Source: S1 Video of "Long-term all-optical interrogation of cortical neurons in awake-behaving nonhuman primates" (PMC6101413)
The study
The authors work on combining optical stimulation with two-photon calcium imaging in the primary visual cortex (V1) of awake rhesus macaques. AAVs were injected into V1 to deliver a red-shifted opsin (C1V1-ts-EYFP) and a calcium indicator (GCaMP5G or GCaMP6s), and the cortex was imaged through an implanted glass window.

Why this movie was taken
It belongs to the visual-stimulation part of the work, with oriented gratings as the stimulus rather than laser light. The monkey held fixation while stimuli were shown on the neurons' receptive field, per the methods for 1 s each with gaps of more than 2 s. It is a single grey-scale panel; GCaMP gets brighter when calcium rises, and EYFP may add some background. The icon at top right is a plain grey disc or a striped disc, presumably blank screen or grating and its orientation. Imaging is described as 8 frames per second after averaging; the printed clock runs from 0 to 12 s. Scale bar 100 µm. Which monkey, indicator and depth were filmed is not stated.

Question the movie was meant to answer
Does the fluorescence in this field change in relation to the gratings, and if so where and when?

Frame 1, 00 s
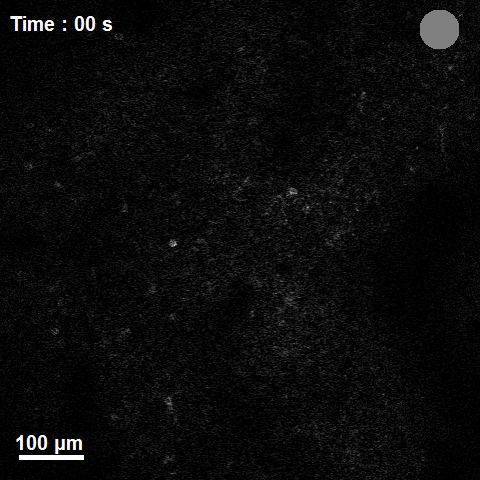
The V1 neurons in this patch are mostly quiet, with little calcium in their cytoplasm, as expected while the monkey holds fixation on what the plain disc suggests is a blank screen. The field, roughly 740 µm across, should hold many virus-infected cells, yet only a few somata about 10 µm wide stand out, some with short processes that are probably dendrites. The faint haze between them is probably neuropil, the mesh of dendrites and axons. The brighter somata could be firing spontaneously, still clearing calcium from earlier activity, expressing more indicator, or carrying EYFP from the opsin; one frame cannot separate these. The dim zone along one side may lie under a surface vessel or have little expression.

In V1, aligned thalamic and cortical inputs make many neurons fire best to edges of one orientation. Spikes open voltage-gated calcium channels, and calcium binding brightens GCaMP within a few hundred milliseconds; the signal then fades over about a second as calcium is pumped out. In macaques, neurons with similar preferences cluster in columns, so a field this wide probably spans several preferences. The gratings will test whether these infected cells still respond to vision, and whether different orientations recruit different groups. This frame is a first reference, but alone it cannot show whether this is the cells' resting level.

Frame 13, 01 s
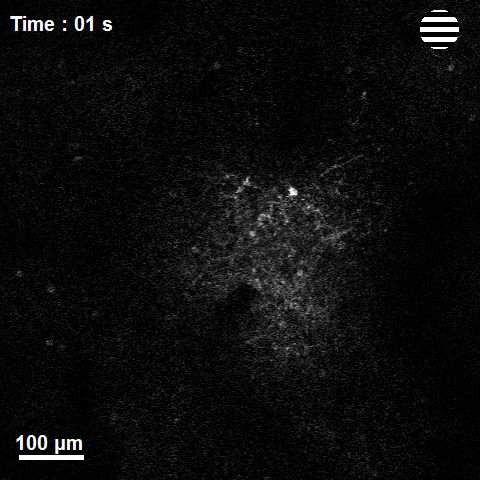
V1 neurons in a central patch of the field have begun responding to the first, horizontal grating. Before it appears, the weak signal in somata and neuropil fades together, with a time constant of about 0.35 s, so steady EYFP or expression alone cannot explain those somata. They may show decaying calcium, although the field-wide fade to black suggests that a pre-grating background was subtracted. Calcium in the patch then rises faintly within about a quarter second of onset and strongly by half a second, which fits retina-to-cortex transmission, spiking and GCaMP's slow rise. One soma responds most strongly, with smaller somata, thin, probably dendritic processes and a dense neuropil glow around it. The glow likely pools calcium in many axons and dendrites, so the patch need not mean every cell fires.

The patch, roughly 200 by 280 µm at half its strength, is about the size expected for an orientation domain in macaque V1, where an 850 µm field is about one hypercolumn (PMC5953536). Haze was wider before the grating, so expression alone probably does not set its edges, but only another orientation can test tuning. A dark notch beside it may be a vessel.

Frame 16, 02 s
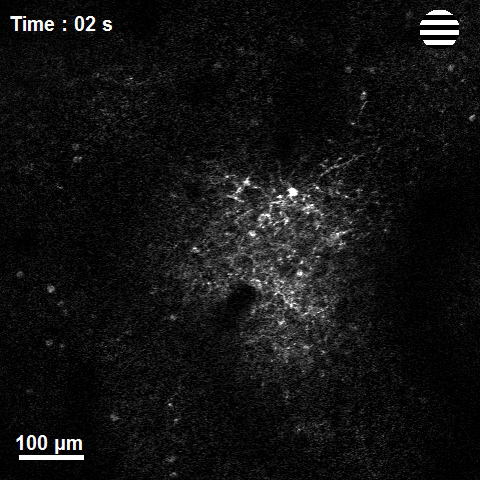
The V1 neurons keep building up calcium while the horizontal grating stays on; its icon also drifts, so direction of motion could contribute to the drive. Over roughly 0.4 s the same central patch brightens steadily without its borders moving outward. This fits sustained spiking in one group of neurons, with calcium arriving faster than it is cleared and GCaMP lagging behind the spikes, rather than a wave spreading through cortex.

Thin branches and bright puncta now stand out from the glow, so much of the signal lies in dendrites and axons, some perhaps reaching in from cells outside this plane. One rounded, dim-centred profile may be a soma whose nucleus excludes GCaMP. The notch stays dark throughout, which supports a vessel.

Scattered somata far outside the patch also brighten, including several along both flanks. They may share this orientation preference or be broadly tuned, so the response is concentrated in the patch but not confined to it.

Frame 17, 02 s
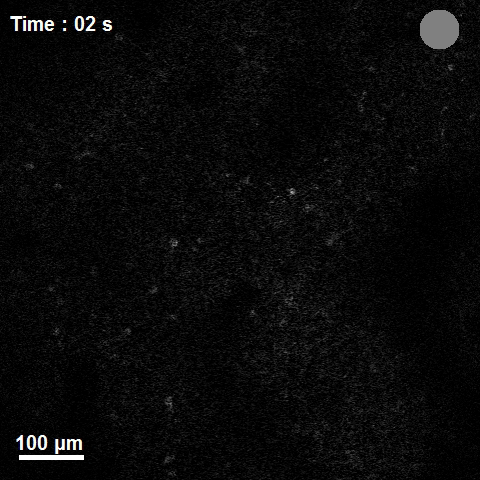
The V1 field returns abruptly to the weak pattern it showed before any grating, so this frame probably begins a new trial rather than showing the horizontal response end. The same haze and the same somata as at clock 00 s reappear at nearly the same strength, including a ring-shaped one just beside the patch. The most responsive soma drops from near saturation to a faint spot, but that spot was just as bright in the opening frame, so it is not what the horizontal grating left behind. The dendritic branches, puncta and neuropil glow of the patch are gone.

The drop takes only an eighth of a second, too fast for calcium extrusion and GCaMP unbinding. In the study's optical-stimulation movie, which shows the same vessels and cells, light-evoked signals take from about half a second to two seconds to decay. The true decay of this response was therefore probably cut out, and clearance cannot be read here.

The patch still proves stimulus-linked, since it is absent from both blanks, and steady EYFP would not switch off. The weak recurring pattern may be calcium left by earlier, unseen stimuli or ongoing activity.

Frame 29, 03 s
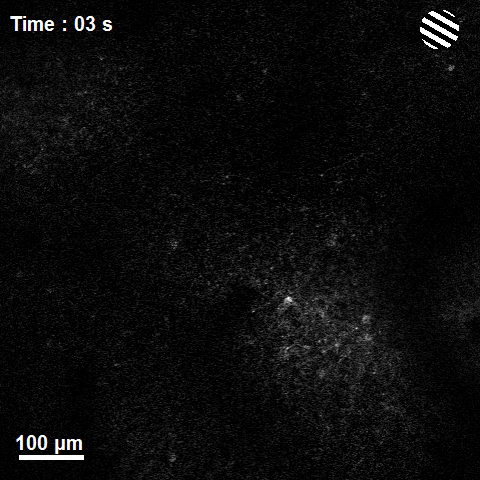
The V1 neurons now answer the second grating, tilted roughly 30° from the first, with a different population. After the leftover calcium signal fades to near darkness, neuropil below the first patch begins to glow about a quarter second after grating onset and is bright by half a second. One soma with a short process, probably a dendrite, responds most strongly, joined by smaller somata and puncta. The soma that dominated the horizontal response stays near background, so this is not a general rise in arousal or a movement artefact; it supports orientation-selective groups, though drift direction could still contribute.

Fainter patches appear at two edges of the field, one about 550 µm away. In macaque V1, domains of similar preference recur at roughly that spacing, so these may be repeats. The edge response also shows that indicator is present beyond the dim zone.

The blank lasted only about a second on the clock, against more than 2 s in the methods, which supports shortened gaps. The pre-grating blackout recurred, strengthening the case for background subtraction.

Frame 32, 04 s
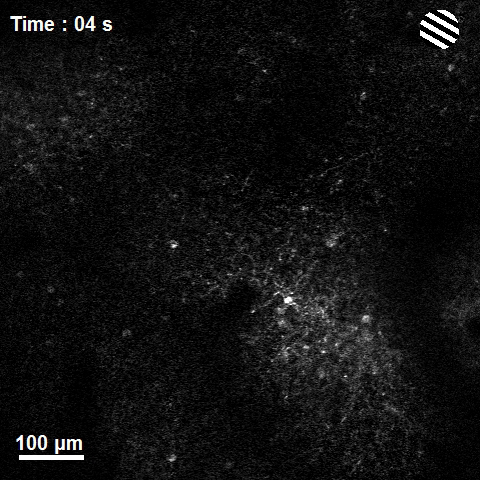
The V1 neurons tuned to this tilted grating keep accumulating calcium while it stays on, and the response strengthens in place over about 0.4 s, as with the first grating. The dominant soma now shows several thin processes, probably dendrites, one reaching about 55 µm. Spikes travelling back into dendrites could open calcium channels there, and synaptic input could add calcium. The branches become clear after the soma, but thin processes hold little indicator and may simply cross the noise later.

Smaller somata appear just below that cell, and puncta sharpen within the neuropil. Fine processes around the dark notch also brighten, while the notch stays dark under this second orientation, strengthening the vessel reading. A thin, beaded process about 100 µm long, outside the main patch, is probably an axon or dendrite whose soma is not identifiable here.

The far patch beyond the opposite flank now resolves into puncta and possible small somata, supporting a genuine second responding group. Isolated somata elsewhere brighten too, so selectivity is again clustered but not absolute.

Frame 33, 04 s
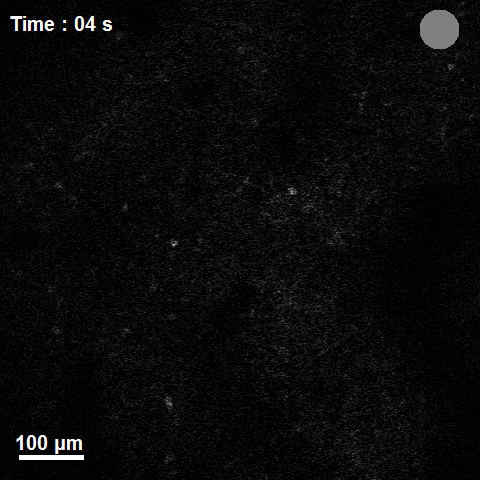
The V1 field resets again to the same weak blank pattern, so the tilted response also stops at what is probably a join between trials, and its own decay is not shown. The dominant soma and its branches vanish within an eighth of a second, and the far patches disappear. The response territories are therefore absent from the blank, which still ties them to visual drive, but nothing here times calcium clearance.

The somata that now stand out are the ones seen at 00 s and 02 s. The soma above the patch is the one that led the horizontal response; it was nearly silent under the tilted grating, yet it returns at its earlier blank level. A small soma to one side, which the tilted grating did drive, and an elongated profile well below the patch are likewise about as bright as in both earlier blanks.

Because the pattern is the same after horizontal, after tilted and before any grating, it is not an offset response or a leftover specific to the tilted grating. Trials following varied, unseen stimuli may have been averaged, leaving a blend of their decaying calcium; ongoing activity that recurs in the same cells is the alternative.

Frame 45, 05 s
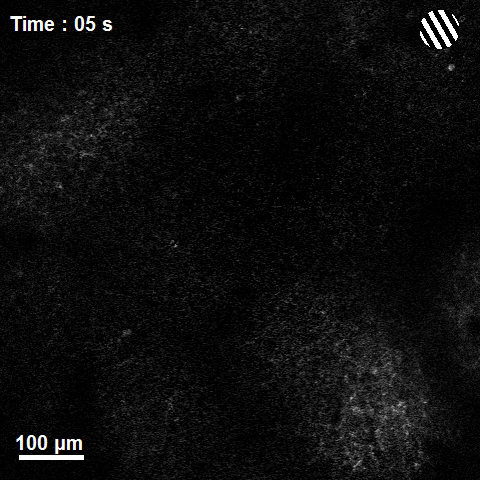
The V1 neurons now answer a third, steeper grating, about 30° further round, with another population. The recurring blank-period signal fades first, from somata and neuropil alike. About a quarter second after onset, neuropil beyond the second patch, further from the horizontal one, begins to glow; by half a second it is bright and full of puncta, some perhaps small somata.

Across three steps the strongest response has shifted in one direction, as expected if preferred orientation changes gradually across the cortical surface, though three stimuli cannot establish a map. A second broad patch rises on the opposite flank, about 600 µm away, perhaps a repeat of the same preference. A closer one at the edge encloses a dark hole, probably a vessel, and the band separating it from the main patch could be vessel shadow rather than a tuning boundary.

No single soma dominates here, so much of this early signal probably comes from axons and dendrites. The soma that led the horizontal response stays dark. The one that led the tilted response is weakly active, at about a fifth of its earlier signal at the same delay, as expected for a cell whose preference lies 30° away.

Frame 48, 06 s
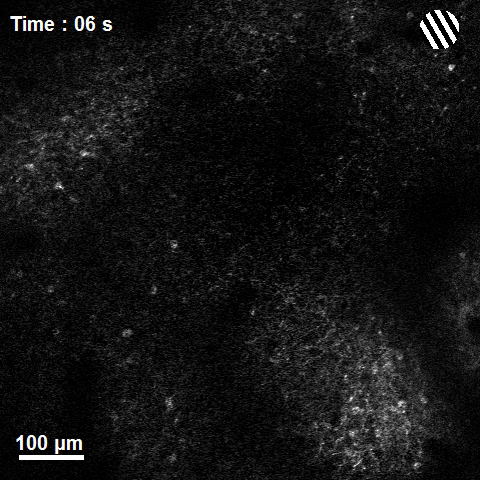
The V1 neurons preferring this steeper grating keep accumulating calcium while it stays on, and their response strengthens in place over about 0.4 s, the third orientation to do so. Cell bodies and neuropil brighten together: on the opposite flank, at least three probable somata now rise out of a glow that was mostly diffuse, and small rounded profiles sharpen in the main patch. As a share of their later level, somata and puncta trail the surrounding neuropil only slightly, by less than an eighth of a second. A soma has a large volume to fill relative to its membrane, but pooled neuropil is also easier to detect early, so most of the apparent delay may be detection.

Fine processes brighten weakly toward the notch, within territory that answered the previous grating, so neighbouring groups probably overlap in tuning rather than meeting at a sharp border. The notch stays dark. Scattered somata between the two patches also strengthen, while the neuropil around them stays much dimmer; these cells may be tuned differently from their neighbours. The patch around the edge hole changes little and stays blurred, perhaps because it lies partly out of focus.

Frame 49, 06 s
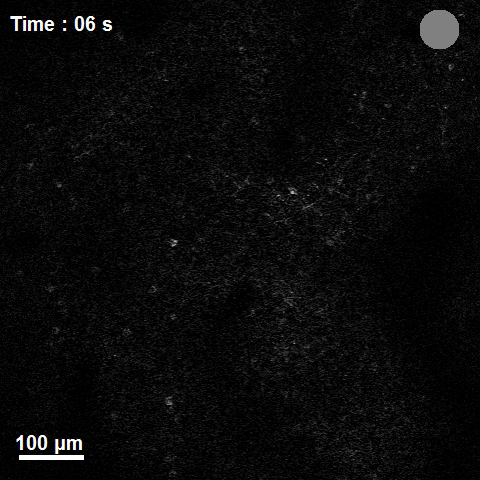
The V1 field resets to the familiar blank pattern, so the end of the steep response is again missing rather than seen. The main patch, its puncta and the opposite-flank somata sink close to background within an eighth of a second, and the glow around the edge hole disappears, as after the first two gratings.

A compact soma and fine, probably dendritic processes appear in the horizontal-preferring territory, which was dim during the steep grating. This looks like release from suppression, but the soma is the one that led the horizontal response, and it is no brighter here than in the three earlier blanks, including the one before any grating. The haze near the notch is likewise stronger than in the steep patch's former core in every blank. Neither needs a cause tied to the steep grating.

The bright soma between the patches responded to this grating, but its blank signal also matches the earlier blanks, so it has not simply held on to its response. A fixed blend of leftovers from unseen trials, or recurring ongoing activity, remains the better reading.

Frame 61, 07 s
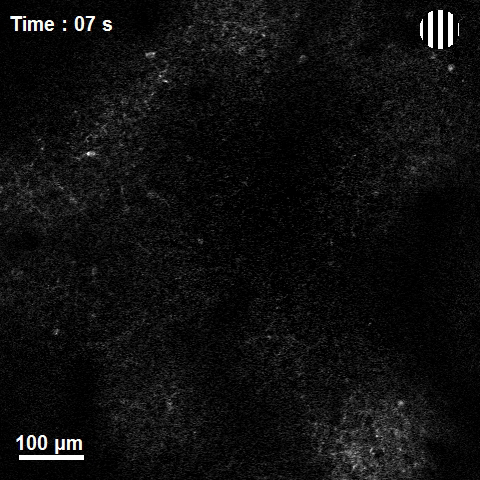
The V1 neurons that prefer the vertical grating now respond, while those that led the horizontal response stay silent. The recurring blank-period signal fades before this grating appears, and the centre then stays dark while neuropil around it lights up, faintly about a quarter second after onset and clearly by half a second. Orthogonal gratings thus drive nearly complementary territories, the strongest evidence yet for orientation clustering. Active suppression may help silence the centre, but a signal already near the display floor cannot show it.

The strongest patch and its counterpart on the opposite flank lie about 650 µm apart and appear to overlap the steep-grating territories, as broad tuning would predict. The horizontal territory lies between them, roughly half a cycle from each, which fits a repeating map. Several compact, probable somata are bright on the opposite flank, whereas the strongest patch is mostly neuropil and puncta with one clear soma.

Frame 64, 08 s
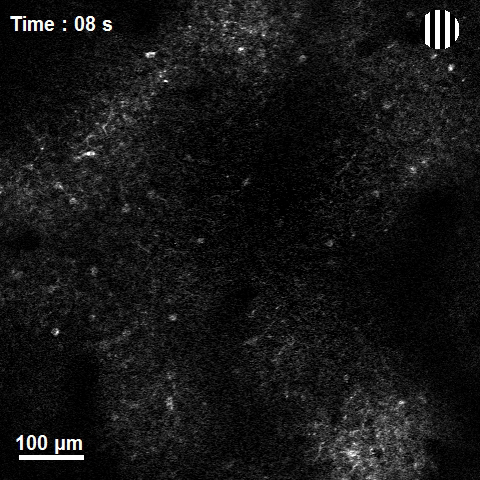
The V1 neurons preferring the vertical grating keep accumulating calcium while it stays on, and their response again strengthens in place over about 0.4 s. Cell bodies emerge more clearly from the early neuropil glow: more compact, probable somata stand out around the horizontal territory, including a pair on one flank where the signal was mostly diffuse.

On the opposite flank, an elongated soma that was already bright gains a clearer process about 25 µm long, and branched, probably dendritic fibres sharpen nearby. Their link to that soma cannot be traced. Backpropagating spikes or synaptic input could raise calcium in them, although thin fibres may simply take longer to exceed the noise.

The centre's neuropil stays largely dark, so sustained drive does not spread into it, yet a few isolated profiles there and at its margin brighten weakly. They are probably broadly tuned cells or cells with preferences unlike their neighbours', so the territories are nearly but not strictly complementary.

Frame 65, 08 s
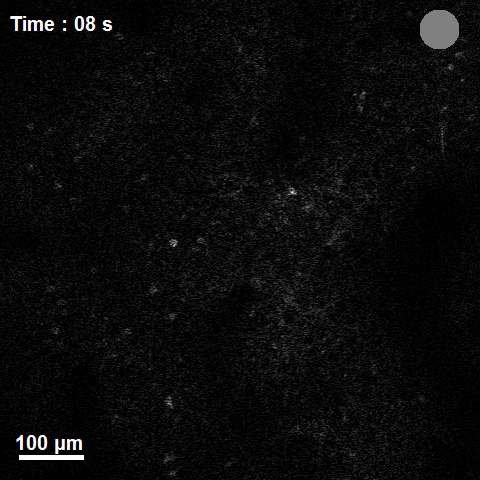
The V1 field returns to its blank pattern for the fourth time after a grating, so the vertical response is cut off rather than seen to decay. The strongest patch and its counterpart on the opposite flank sink close to background within an eighth of a second.

The centre, silent under vertical, regains its weak neuropil glow and the compact soma that led the horizontal response, and the glow extends past the notch into tilted-grating territory. The glow is marginally stronger than before, but its layout matches the blanks after horizontal, tilted and steep gratings and the one before any grating. If vertical had suppressed the centre and rebound followed, this blank should differ in kind from the one after horizontal, and it does not. Rebound is therefore not supported; leftovers blended across unseen trials, or recurring ongoing activity, fit better.

The ring-shaped soma beside the centre, its dim middle probably a GCaMP-poor nucleus, is also back at its usual blank level although vertical barely drove it. One elongated profile, active during the grating, stands out again, but it does so in every blank and so need not be outlasting its neighbours.

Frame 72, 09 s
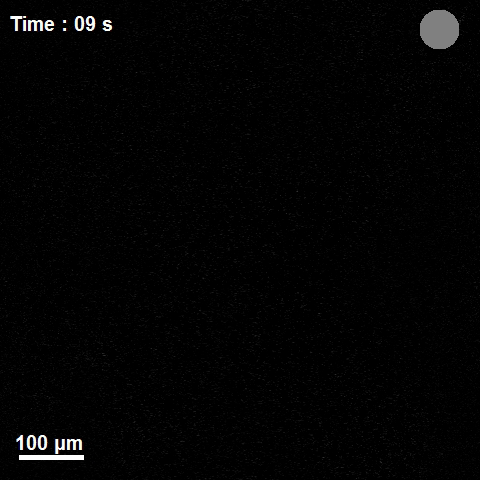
The V1 neurons lose the last of the recurring blank-period signal. The compact soma, the ring-shaped soma beside the centre and the weak neuropil glow fade along similar curves, falling to nearly half within a quarter second and to about a tenth by half a second. Calcium extrusion with no renewed spiking could produce this, and no new group becomes active.

The fade reaches every structure and leaves only uniform noise, even though resting GCaMP and any EYFP should keep a faint glow. Calcium clearance alone therefore probably does not explain the darkness; subtraction of a pre-grating baseline fits better. Such subtraction would hide steady firing and any drop below baseline, and would make the remaining decay look faster than it is.

The darkness is thus a reference level set for the next grating, not proof that these cells are silent.

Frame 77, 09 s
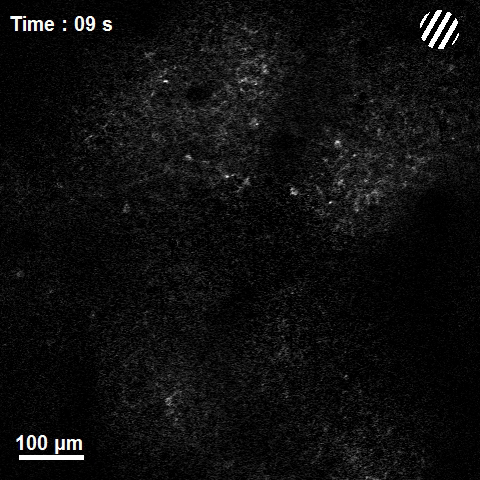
The V1 neurons preferring a fifth grating, about 30° past vertical, now respond, after quiet that lasts about a quarter second from onset. Neuropil then brightens faintly, and by half a second two strong patches appear between the dark centre and the far edge of the flank opposite the main steep and vertical patch. This is largely new ground: it stayed dim under the steep grating and was only weakly active under vertical. The steep grating's own counterpart further along that flank responds much less now, and so does the main steep and vertical patch near the opposite edge, where activity is weak and mostly diffuse. The active territory has therefore moved on. One patch reaches down toward the dark horizontal territory; if preference cycles every 180°, this group should adjoin it from the side opposite the tilted-grating group, as it does.

Two compact, probable somata between and within the strong patches become clear only in the last eighth of a second, after neuropil and a few puncta. One, at the margin of the centre, is the soma that led the horizontal response and was silent under the intervening orientations, so its preference probably lies between horizontal and this grating. Its delay may reflect weaker drive, slow somatic filling or easier early detection of pooled neuropil. A round hole about 40 µm wide stays dark inside one patch, probably a vessel; the gap between patches could be vessel shadow or different tuning.

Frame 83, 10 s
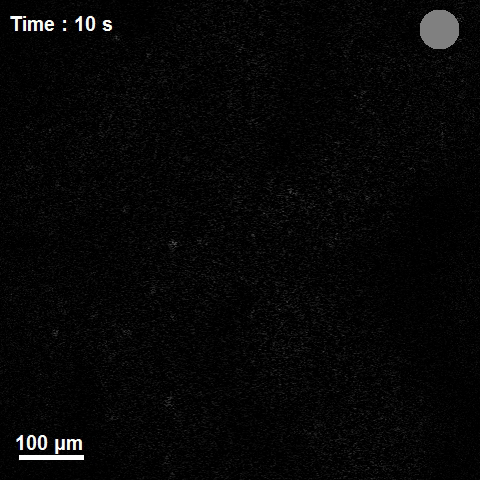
The V1 neurons preferring this fifth grating keep accumulating calcium for about 0.4 s, and then the field jumps back to the usual blank pattern. While the grating is on, both strong patches brighten in place. The soma at the margin of the dark centre, which also led the horizontal response, becomes one of the brightest cells, so it is driven across at least these two orientations. Branched, probably dendritic fibres and puncta sharpen. The weak activity near the opposite edge also strengthens, with one clear soma.

Most of the signal then disappears between two neighbouring frames, about an eighth of a second, whereas the remainder fades smoothly over about half a second. Calcium extrusion and GCaMP unbinding should not run so fast and then slow, so the first step is probably a join between trials. What remains has the layout of every earlier blank, not of the fifth response.

The marginal soma keeps a weak signal no brighter than its level after gratings that never drove it. The ring-shaped soma beside the centre, nearly silent under this grating, is bright again in the blank and dwindles a little more slowly than the marginal cell. It may clear calcium more slowly or have been active during unseen time.

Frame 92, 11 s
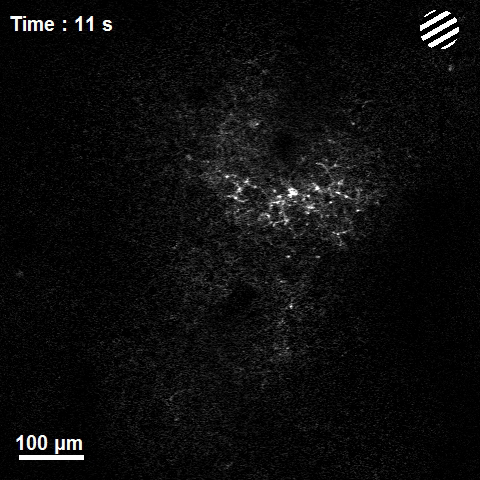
The V1 neurons preferring a sixth grating, about 30° beyond the fifth and 30° short of horizontal, now respond, and activity returns to the centre. The last blank-period signal is gone within about a quarter to half a second, and the field is still dark just after grating onset. Branched, probably dendritic processes and puncta then brighten in a central band roughly 200 µm wide, with diffuse neuropil on either side. A compact soma among them already carries signal when the processes first appear, and over the last eighth of a second it becomes the clearest cell, so here cytoplasm and processes fill almost together.

This soma is the one that led the horizontal response and joined the fifth. It was nearly silent under the tilted, steep and vertical gratings, so its preference probably lies within this range of orientations, on the sixth grating's side of horizontal. The band overlaps the horizontal territory, as expected if preference wraps around at 180° and neighbouring orientations share broadly tuned cells. The far flanks, strong under the vertical grating, stay near background apart from isolated spots. A round hole above the band stays dark, probably a vessel.

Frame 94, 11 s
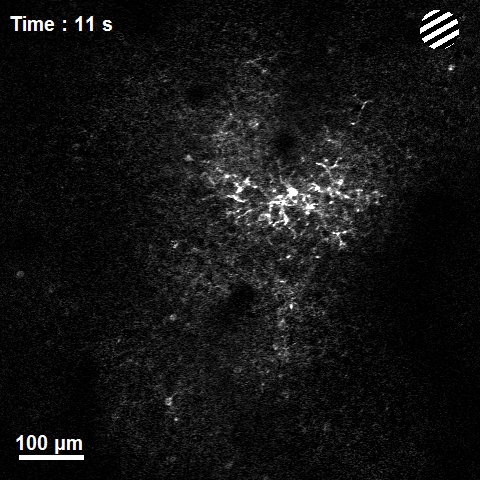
The V1 neurons preferring this sixth grating keep accumulating calcium while it stays on, and over about a quarter second the central band brightens largely in place. The dominant soma now shows fine processes, including one about 40 µm long toward the round hole, and forked, probably dendritic branches sharpen on both sides. The active mesh spans roughly 270 µm, wider than the basal dendrites of a typical macaque V1 pyramidal cell, so several neurons probably contribute.

Order differs between cells. The central soma was bright before its finest process, whereas on a far flank a faint process preceded a soma whose dim centre probably marks its nucleus. Slow somatic filling and late detection of thin fibres may both operate, so neither explains every cell.

Weaker neuropil also rises around the band and in a strip past the notch, into probable tilted-grating territory, as overlapping tuning would allow. Both dark holes persist, supporting vessels.

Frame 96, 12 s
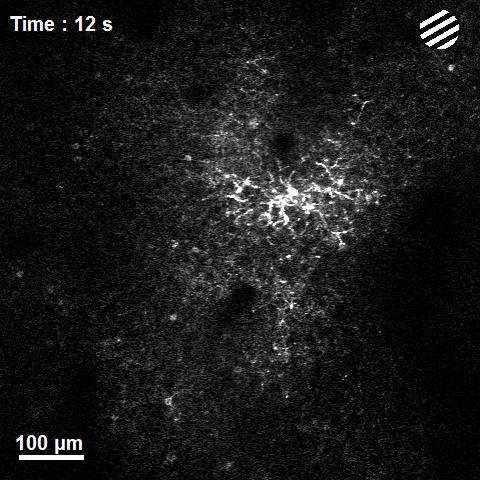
The V1 neurons preferring this sixth grating keep accumulating calcium over the last quarter second, but now the change is mostly added detail within the same central band. The dominant soma shows several fine processes fanning toward the round hole where one was clear before, which fits the dendrites of one cell filling with calcium from backpropagating spikes or synaptic input. That soma saturates the display, so a plateau in its own calcium cannot be judged.

Weaker members join late: a small soma between the band and the notch becomes distinct, a faint pair emerges on one flank, and puncta sharpen in the strip beyond the notch. They may be less strongly driven and cross the noise later.

The clock ends with this grating still on. Its offset is unseen, and so probably are the other five, because each earlier grating is followed by a jump to one shared blank pattern. Across the movie, calcium rises about a quarter second after each grating, in territories that shift with orientation and come nearly full circle. Without visible repeats or the opposite drift direction, this strongly suggests orientation tuning but does not measure it.

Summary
V1 neurons receive oriented visual input, fire, and admit calcium through voltage-gated channels, which brightens GCaMP. Here six gratings about 30° apart drive different but overlapping groups. Horizontal (1–2 s) activates the centre. The tilted grating (3–4 s) activates neuropil and a branched soma beside the notch, plus distant patches. The steep (5–6 s) and vertical (7–8 s) gratings engage paired patches on opposite flanks, about 600–650 µm apart, while under vertical the centre stays mostly dark. The fifth (9–10 s) drives two patches on largely new ground beside the centre, and the sixth (11–12 s) returns activity to a central band rich in probable dendrites. Each response appears roughly a quarter second after onset and strengthens in place, without a spreading wave. This fits clustered preferences that cycle over 180°, as known in macaque V1. One central soma leads the horizontal and sixth responses, joins the fifth, and is nearly silent under the other three. Probable joins between trials and baseline subtraction hide true decay, steady firing and suppression.

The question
Yes, fluorescence changes with the gratings. The movie answers where, and when responses begin, but not how they end; tuning is answered only partly. Signal rises after each grating and is absent from the blanks, but each earlier response is followed within an eighth of a second by one shared blank pattern, so no offset is truly shown. Place depends on orientation: beside and below the notch at 04 s, between the centre and the far flank at 09 s, the centre at 12 s. The near-complementary horizontal and vertical responses (1–2 s, 7–8 s) argue against arousal, motion or steady EYFP. Each grating appears once, possibly as an average of repeats, so reliability, direction effects and tuning width remain unmeasured. Nothing here tests the opsin or reports which cells carry it.

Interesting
All six blanks, including the one before any grating, share the same somata and haze at nearly the same strength, with no trace of which grating came before. Rebound or offset responses to the preceding grating cannot explain that. Leftover calcium averaged over trials with varied earlier stimuli fits, since the pattern resembles the mean of all six responses; recurring ongoing activity could add to it. I am confident of the recurrence, less so of the cause; uncut single trials with long blanks would test it.

A ring-shaped soma beside the centre is bright in every blank, and also under the tilted, steep and sixth gratings while surrounding neuropil stays dim; vertical and the fifth barely drive it. Its blank signal is unusually large for its responses. In the study's optical-stimulation movie, which shows the same field, a soma at this place is strongly excited and clears over about two seconds, against about 0.6 s for the field. Slow clearance or heavy indicator expression is therefore a good candidate, and it may carry the opsin or be driven synaptically. Its cell type is unknown; tuning curves and opsin labelling would help.

Neuropil seems to brighten before somata, but as a share of later signal the lead is less than an eighth of a second, and the central soma shows no clear lag under the sixth grating. Incoming axons could still lead somatic firing, but pooling, saturation and clipping at the baseline could produce the same impression. Confidence is low; faster imaging with sparse labelling or axon-targeted GCaMP could separate them.

